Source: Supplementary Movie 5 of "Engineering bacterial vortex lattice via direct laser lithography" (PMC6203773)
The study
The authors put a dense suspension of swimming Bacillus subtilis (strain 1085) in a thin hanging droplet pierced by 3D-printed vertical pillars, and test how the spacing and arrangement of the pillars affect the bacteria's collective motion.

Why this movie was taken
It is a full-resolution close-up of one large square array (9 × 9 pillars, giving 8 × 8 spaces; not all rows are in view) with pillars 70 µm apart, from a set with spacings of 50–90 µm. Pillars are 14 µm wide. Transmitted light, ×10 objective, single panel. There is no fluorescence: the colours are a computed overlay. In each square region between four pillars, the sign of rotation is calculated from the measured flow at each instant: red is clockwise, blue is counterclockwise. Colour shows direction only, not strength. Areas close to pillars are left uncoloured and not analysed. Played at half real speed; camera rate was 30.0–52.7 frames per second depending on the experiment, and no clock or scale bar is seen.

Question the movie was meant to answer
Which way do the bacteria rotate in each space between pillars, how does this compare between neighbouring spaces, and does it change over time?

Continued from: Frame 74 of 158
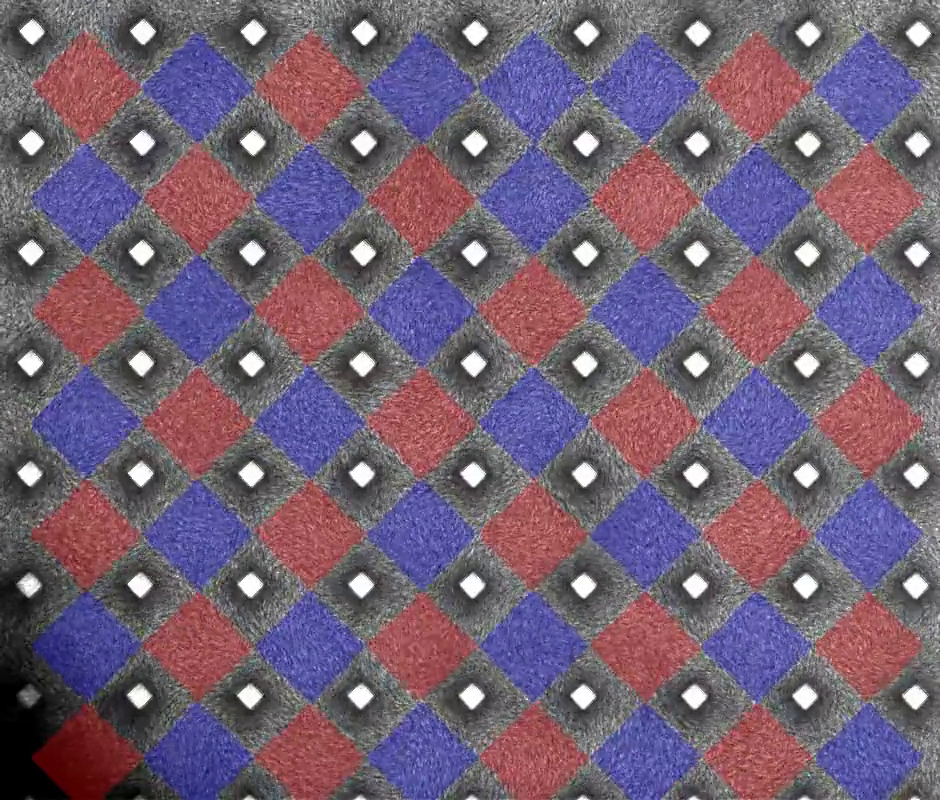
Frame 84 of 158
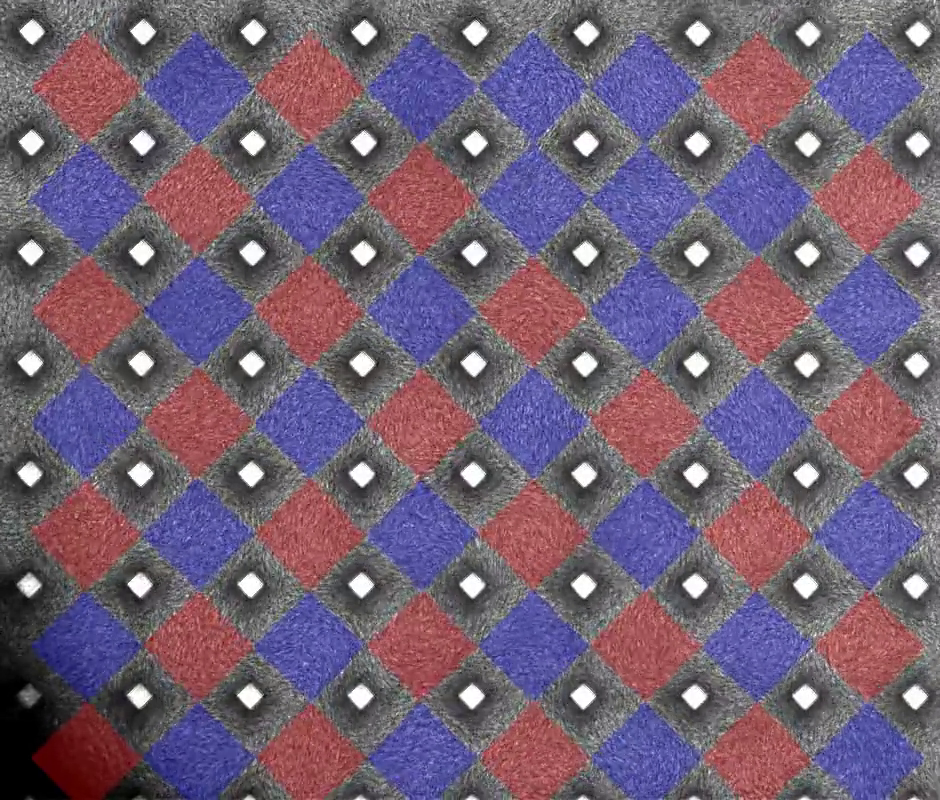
The bacteria keep most of the lattice intact, but a new second-row fault lowers order to 54 of 56 spaces in register. The top-row misfit persists counterclockwise although all its neighbours turn the same way, so their coupling has not yet overcome whatever sustains it, possibly flow from the open suspension. The vortex beside it, toward the left, turns clockwise only briefly and then recovers. This resembles an aborted hand-off: the flip relieves one like-rotating gap but creates two.

A second-row vortex diagonal to the misfit then turns counterclockwise and holds, against all four neighbours. It outlasts the few-frame flickers seen in the interior earlier. Four like-rotating vortices now surround one pillar, two of them misfits. The older misfit may have weakened the two neighbours they share, reducing their hold on this vortex. Flow circling the pillar clockwise could also accommodate all four, but that region is not analysed. All other vortices keep their sense, so disorder remains local.

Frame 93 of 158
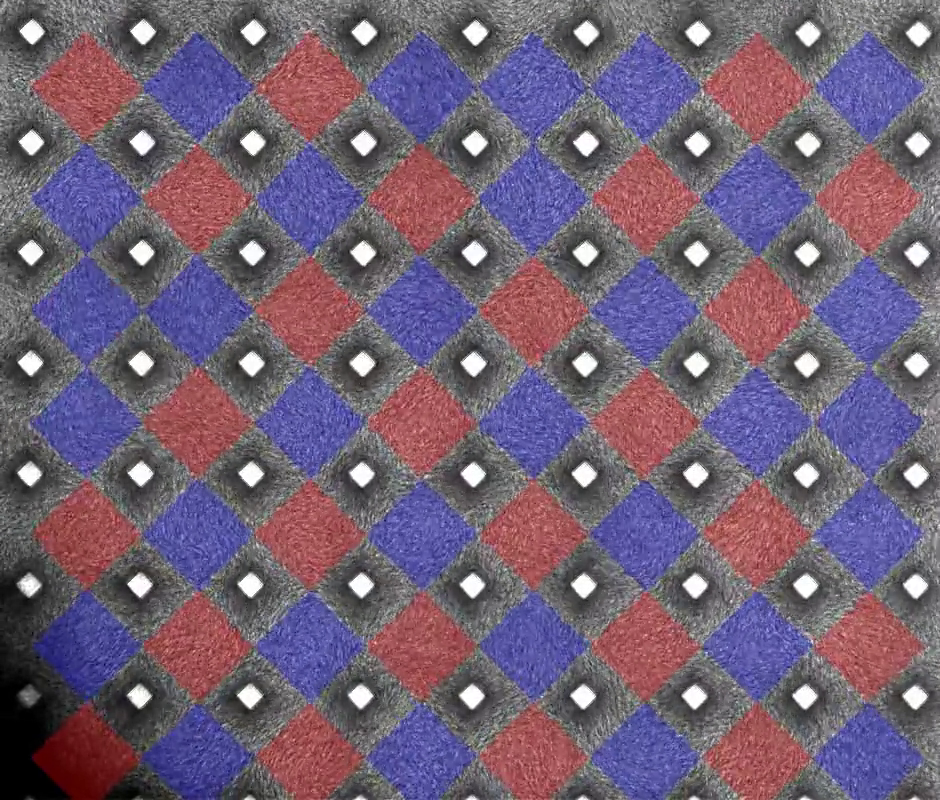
The bacteria clear the second-row fault while new reversals at the open border lower order to 53 of 56 spaces in register. The second-row vortex regains its clockwise rotation at frame 85 and, after one flicker, holds. Its four counter-rotating neighbours probably outweighed any disturbance from the nearby top-row misfit, which persists.

On the left edge, a fourth-row vortex turns clockwise for a few frames and recovers; the vortex above it then turns counterclockwise and remains so. The same column followed a similar sequence earlier, supporting a border site where errors are repeatedly renewed. A delayed hand-off or a fresh push from outside could explain it. A fourth-row vortex on the right edge also turns counterclockwise and, after an early flicker, holds against all three neighbours.

A top-row vortex near the left corner flips clockwise twice, one frame each time, suggesting net rotation close to zero. The vortex in the dim lower-left corner also changes sign briefly, but there the measured rotation is less certain. All three remaining misfits border open suspension, while the interior is again fully in register.

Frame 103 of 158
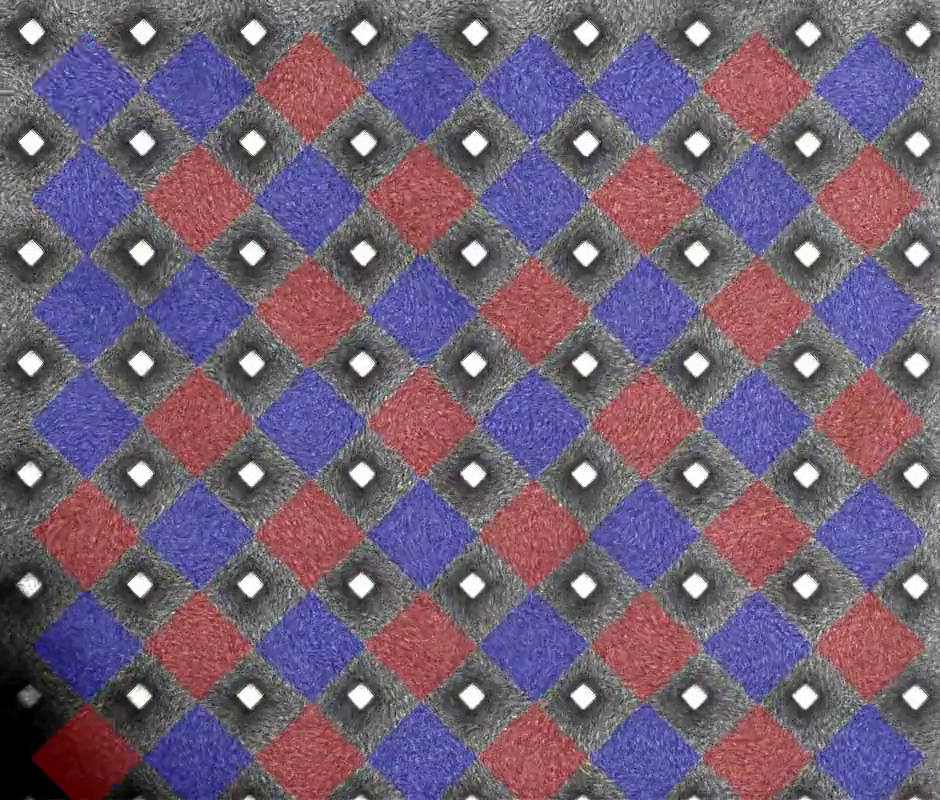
The bacteria hold the lattice at 53 of 56 spaces in register, while one border error heals and another appears. The right-edge misfit turns clockwise almost at once and stays so; its three counter-rotating neighbours probably pulled it back. In the top row, the vortex beside the upper-left corner turns clockwise for two frames and recovers.

On the left edge, the third-row misfit persists and the second-row vortex above it twice turns clockwise, then recovers. This looks like an aborted hand-off: each flip relieves the clash with the misfit but creates two others. In the current frame the upper-left corner vortex turns counterclockwise, leaving four like-rotating vortices down that edge. A stream in the open suspension may be shearing along them, and a corner vortex has only two neighbours to resist it. Having just appeared, this may be brief.

The lower-left vortex also switches repeatedly, but its dim image makes its measured rotation uncertain. All interior vortices keep their sense, and the top-row misfit remains, so the core is again more secure than the border, as coupling from four neighbours would predict.

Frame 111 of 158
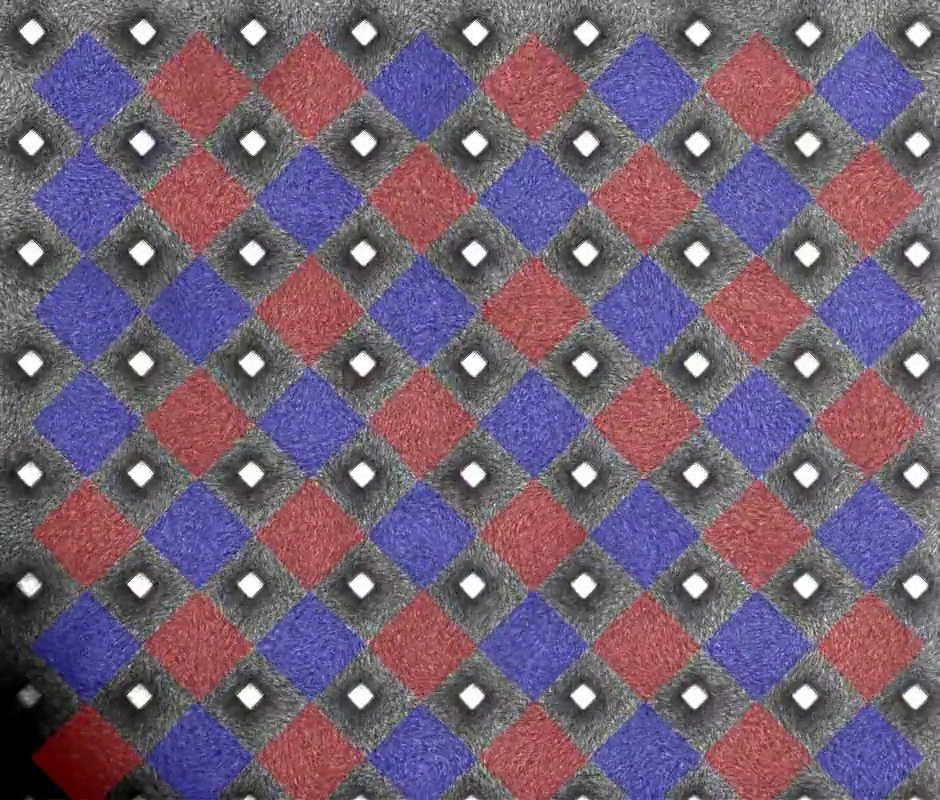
The bacteria briefly relieve the long-lived top-row error, but a mismatch at the upper-left corner grows, so the lattice stays at 53 of 56 spaces in register. The right-of-centre misfit, counterclockwise since frame 43, turns clockwise at frame 110, only two frames ago. That relieves all three like-rotating gaps, as coupling predicts. The long delay suggests something opposed that coupling until now, probably flow from the open suspension. The measured circulation in this space was strong around frames 77–92 and then faded, so the reversal followed a loss of strength; it is still too new to call a lasting repair.

The corner vortex turns clockwise for one frame, then settles counterclockwise, so its error lasts longer than a flicker. The top-row vortex beside it then turns clockwise at frame 109, within a frame of the distant reversal. The corner pair now counter-rotates, but the neighbour's flip creates two clashes while removing one. This could be the first step of another hand-off, though it has only just appeared. Four like-rotating vortices still line the upper left edge, consistent with sustained shear from outside. The interior keeps its rotation throughout.

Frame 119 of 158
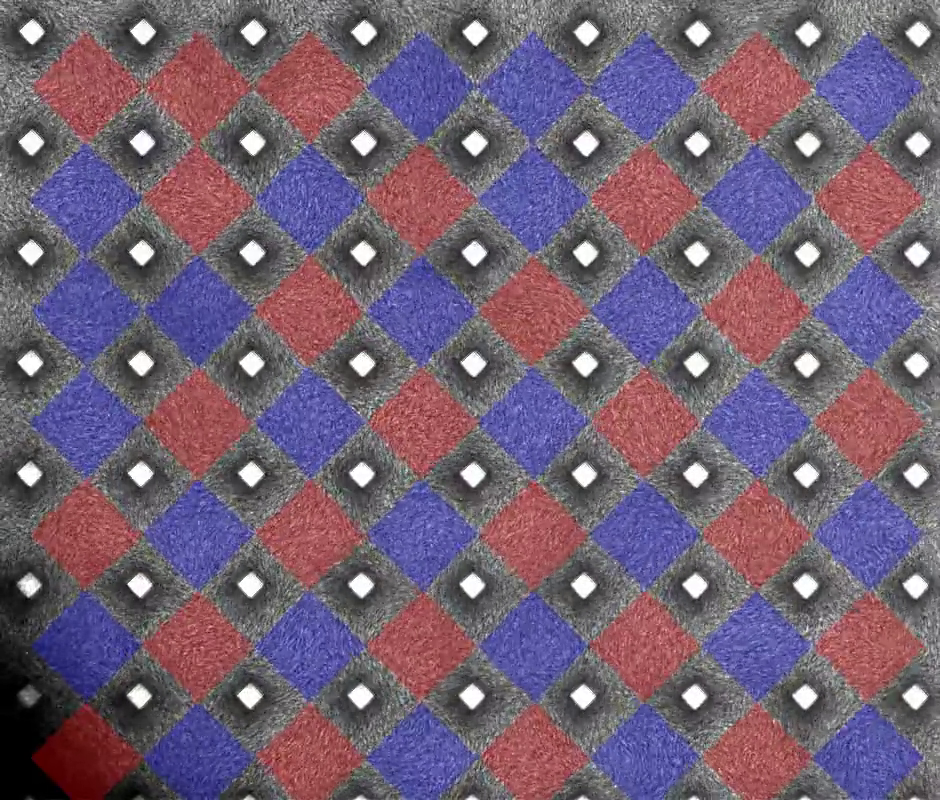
The bacteria complete the hand-off at the upper-left corner but lose the reversal farther along the top row, so the lattice stays at 53 of 56 spaces in register. The corner vortex turns clockwise at frame 115 and holds, six frames after its neighbour flipped. That moves the error one space along the edge, to a vortex now rotating like all three of its neighbours; coupling should favour its reversal.

The right-of-centre vortex returns to counterclockwise at frame 114, after only four frames in register, and stays so. Its measured circulation is weak on both sides of the change, about a third of a typical vortex, so it is near balance: a modest push from the open suspension could keep it out of register against three opposing gaps. The cause of that push is not visible here.

The left-edge misfit persists. All three errors border open suspension, while every interior vortex keeps its sense, again consistent with more secure coupling there.

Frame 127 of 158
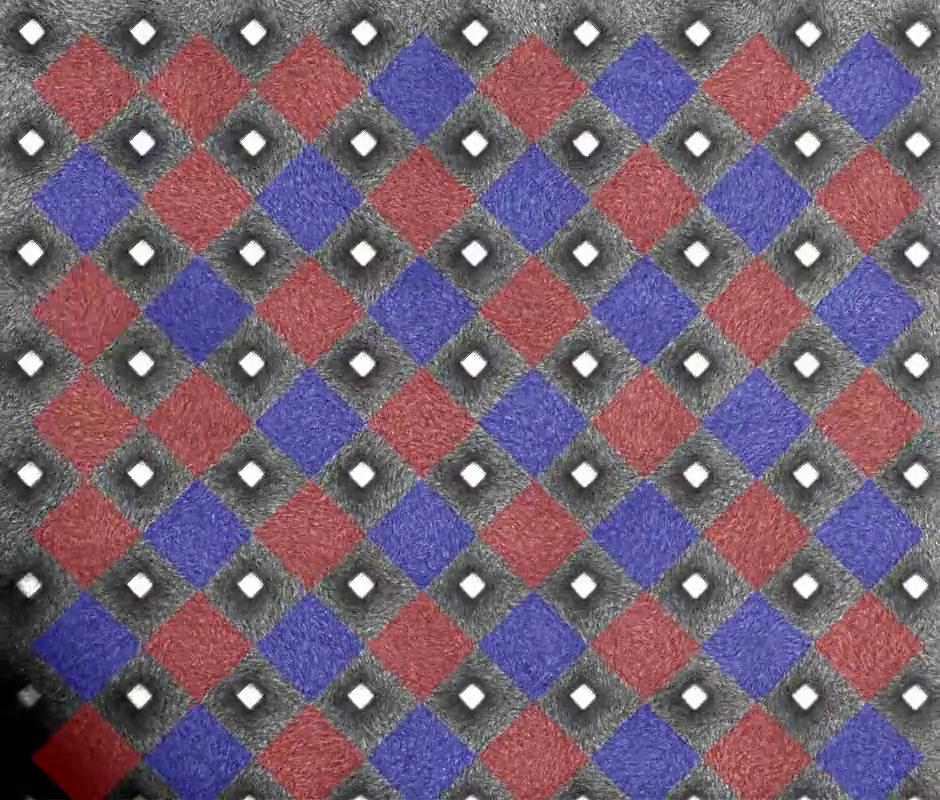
The bacteria bring the lattice to 54 of 56 spaces in register by repairing one top-row error and passing another down the left edge. The right-of-centre top-row vortex turns clockwise by frame 122 and holds, relieving all three of its clashes. Its previous reversal soon relapsed, so whatever opposed coupling there may have only temporarily weakened.

On the left edge, the fourth-row vortex turns clockwise by frame 126, while the third-row misfit above it reverses only by frame 127. The neighbour again leads. At frame 52 the same move was simultaneous; this clearer order makes a fast hand-off more plausible there too. The displaced misfit now rotates like all three neighbours, so coupling should favour its return.

The misfit beside the upper-left corner persists despite three opposing gaps, so coupling alone does not set the edge. The interior keeps its pattern apart from one momentary third-row reversal, probably net rotation near zero.

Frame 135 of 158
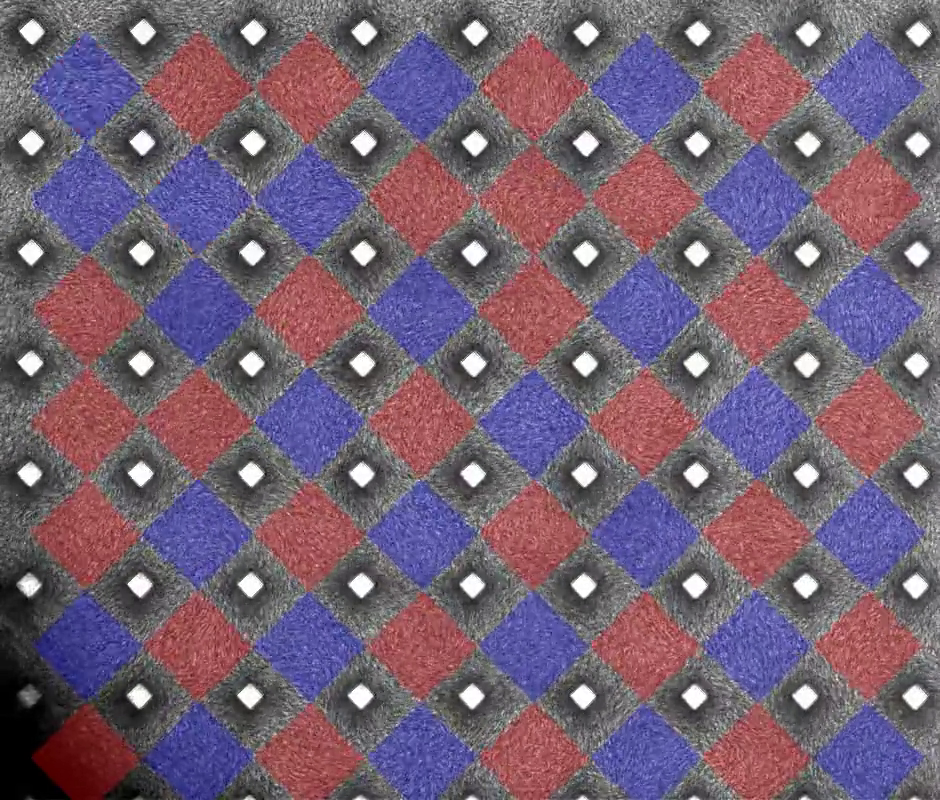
The bacteria lose order along the upper border and one space inward, leaving 51 of 56 spaces in register. A second-row vortex near mid-array turns clockwise by frame 128 and, apart from one-frame returns at 131 and 133, stays that way although all four neighbours do too. Its measured circulation is weak, under half that of a typical interior vortex for most of this time, so it is easily tipped, and coupling has not yet restored it.

At the upper left, the second-row vortex beneath the top-row misfit flickers counterclockwise at frame 133, then turns counterclockwise again at 135 together with the corner vortex beside the misfit. Each now counter-rotates against the misfit, forming a three-vortex patch of the opposite checkerboard. For the corner vortex, the flip relieves one clash and creates one; for the second-row vortex, it relieves one but creates three. The misfit itself circulates as strongly as a vortex in register, so its flow probably contributed, as could a stream from the open suspension; both flips are too new to call lasting.

The left-edge misfit persists against three opposing gaps. Deeper rows keep their rotation, so the disturbance remains shallow, but the second row is less secure than the core beneath it.

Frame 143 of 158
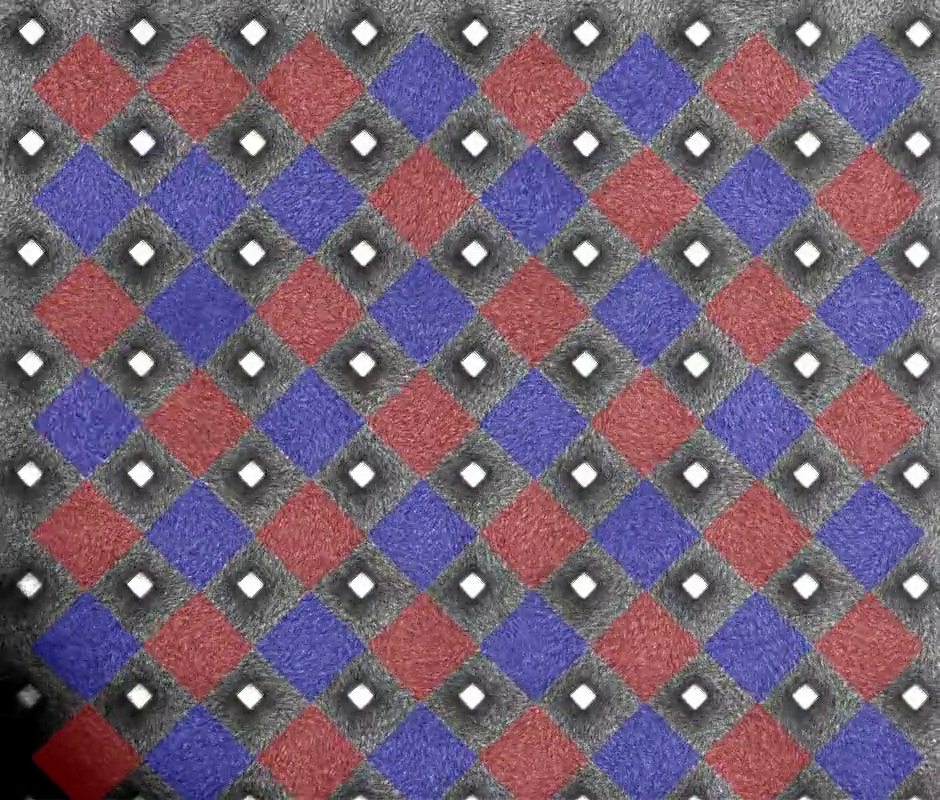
The bacteria restore three spaces and bring the lattice to 54 of 56 in register, leaving one inward-reaching mismatch at the upper left. The mid-array second-row vortex turns counterclockwise by frame 142, so its four clockwise neighbours probably did pull it back, but only after more than ten frames. While it was still faulty, the vortex diagonally below it turned clockwise at frame 136 and soon recovered, so the fault did not spread. The left-edge fourth-row misfit turns counterclockwise only in the current frame, as coupling predicted, and may yet relapse.

The upper-left corner vortex alternates sense several times before ending clockwise. Its only two neighbours turn oppositely and pull it both ways, so its net rotation is probably near zero; the previous note's three-vortex patch was not stable. The second-row flip beneath the top-row misfit holds, despite three opposing gaps. As around frame 66, a border misfit seems to recruit the vortex just inside it, although outside flow could drive both.

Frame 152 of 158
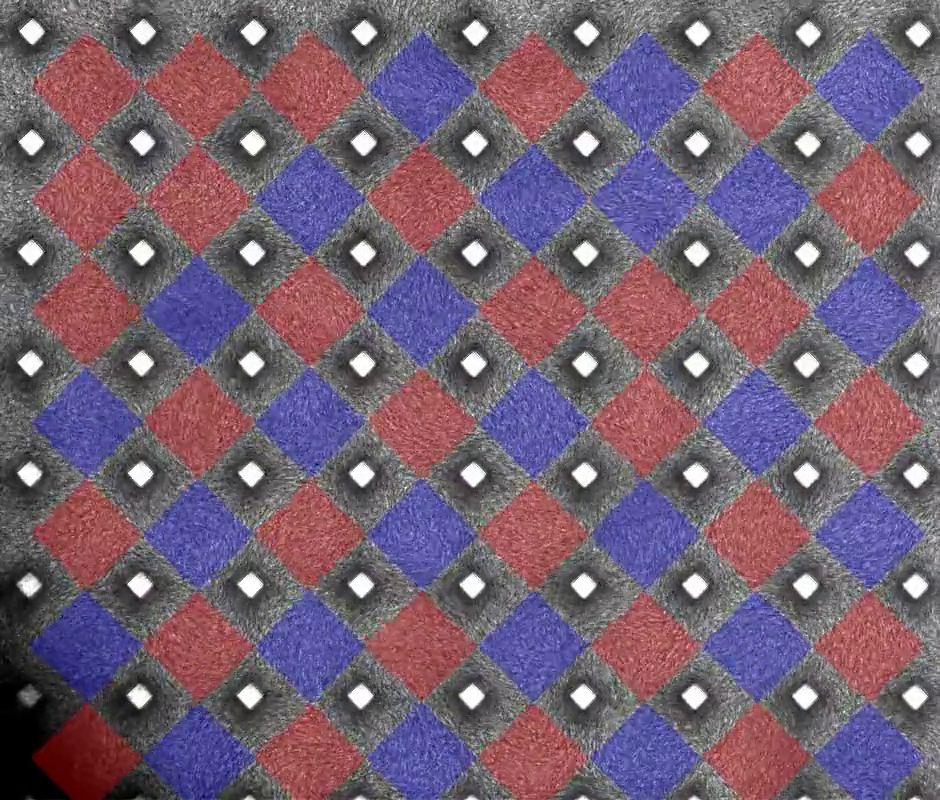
The bacteria repair one inward fault only to develop another deeper in the lattice, ending at 52 of 56 spaces in register. The second-row vortex beneath the top-row misfit turns clockwise at frame 144 and holds, so its three opposing gaps probably outweighed the misfit; recruitment from the border fails here, as it did after frame 66. The left-edge fourth-row repair also lasts, leaving only the top-row misfit out of register for five frames.

By frame 149, a third-row vortex right of centre turns clockwise among four clockwise neighbours and stays so. The vortex above it then turns counterclockwise at frame 152, relieving their shared gap but creating three clashes. This resembles the first step of a hand-off, now between interior vortices with no neighbouring border misfit, so internal turbulent fluctuations probably suffice to seed errors. The left-edge second-row vortex flickers clockwise at frame 150 and does so again at 152, against all three neighbours. Both latest flips may be brief; the lower rows keep their rotation.

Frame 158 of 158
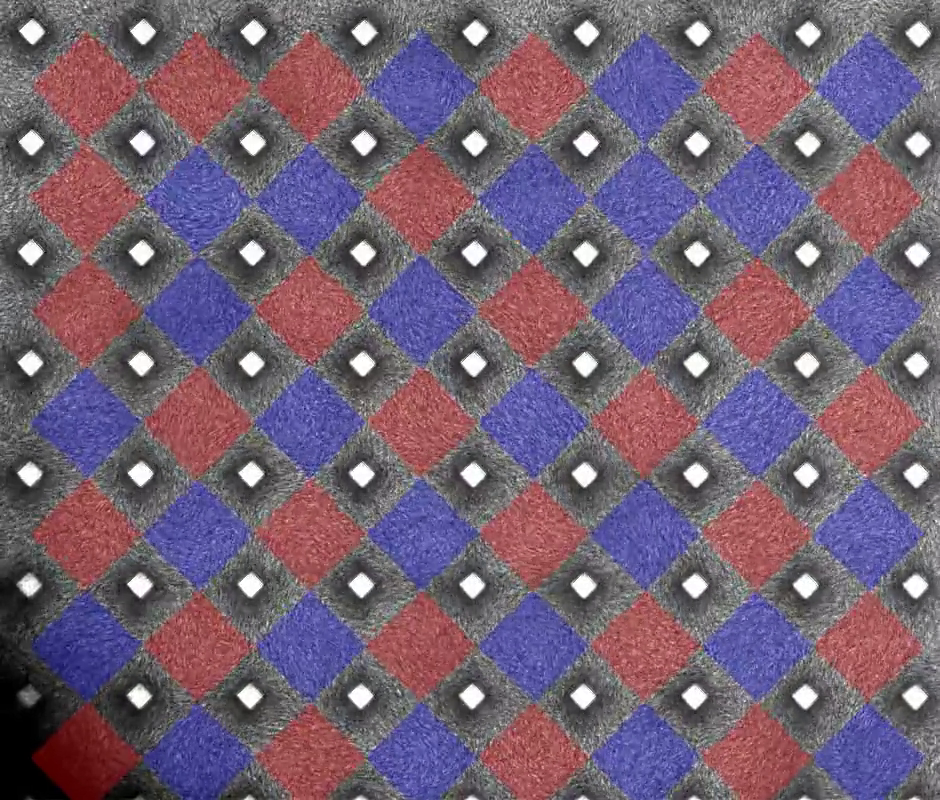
The bacteria complete the hand-off between interior vortices but extend the mismatch at the upper left, so the lattice ends at 52 of 56 spaces in register. The third-row misfit turns counterclockwise at frame 157, five frames after the vortex above it flipped. The error thus moves up one space without help from a border misfit, supporting a locally generated fault. It now clashes with all four neighbours; one of these, the vortex to its left, turns clockwise for frame 157 alone, like an aborted further hand-off.

The left-edge second-row misfit persists. Beside it, the second-column vortex turns counterclockwise at frame 157 and stays so in the last frame. That relieves two clashes and creates two, so equal coupling is neutral and a small fluctuation could decide it.

The lower four rows keep their checkerboard. The bacteria thus sustain alternating rotation across most of the array while local, mostly repairable errors keep appearing. Coupling through the shared gaps, disturbed by turbulence, is the likely explanation, but neither force is measured here.

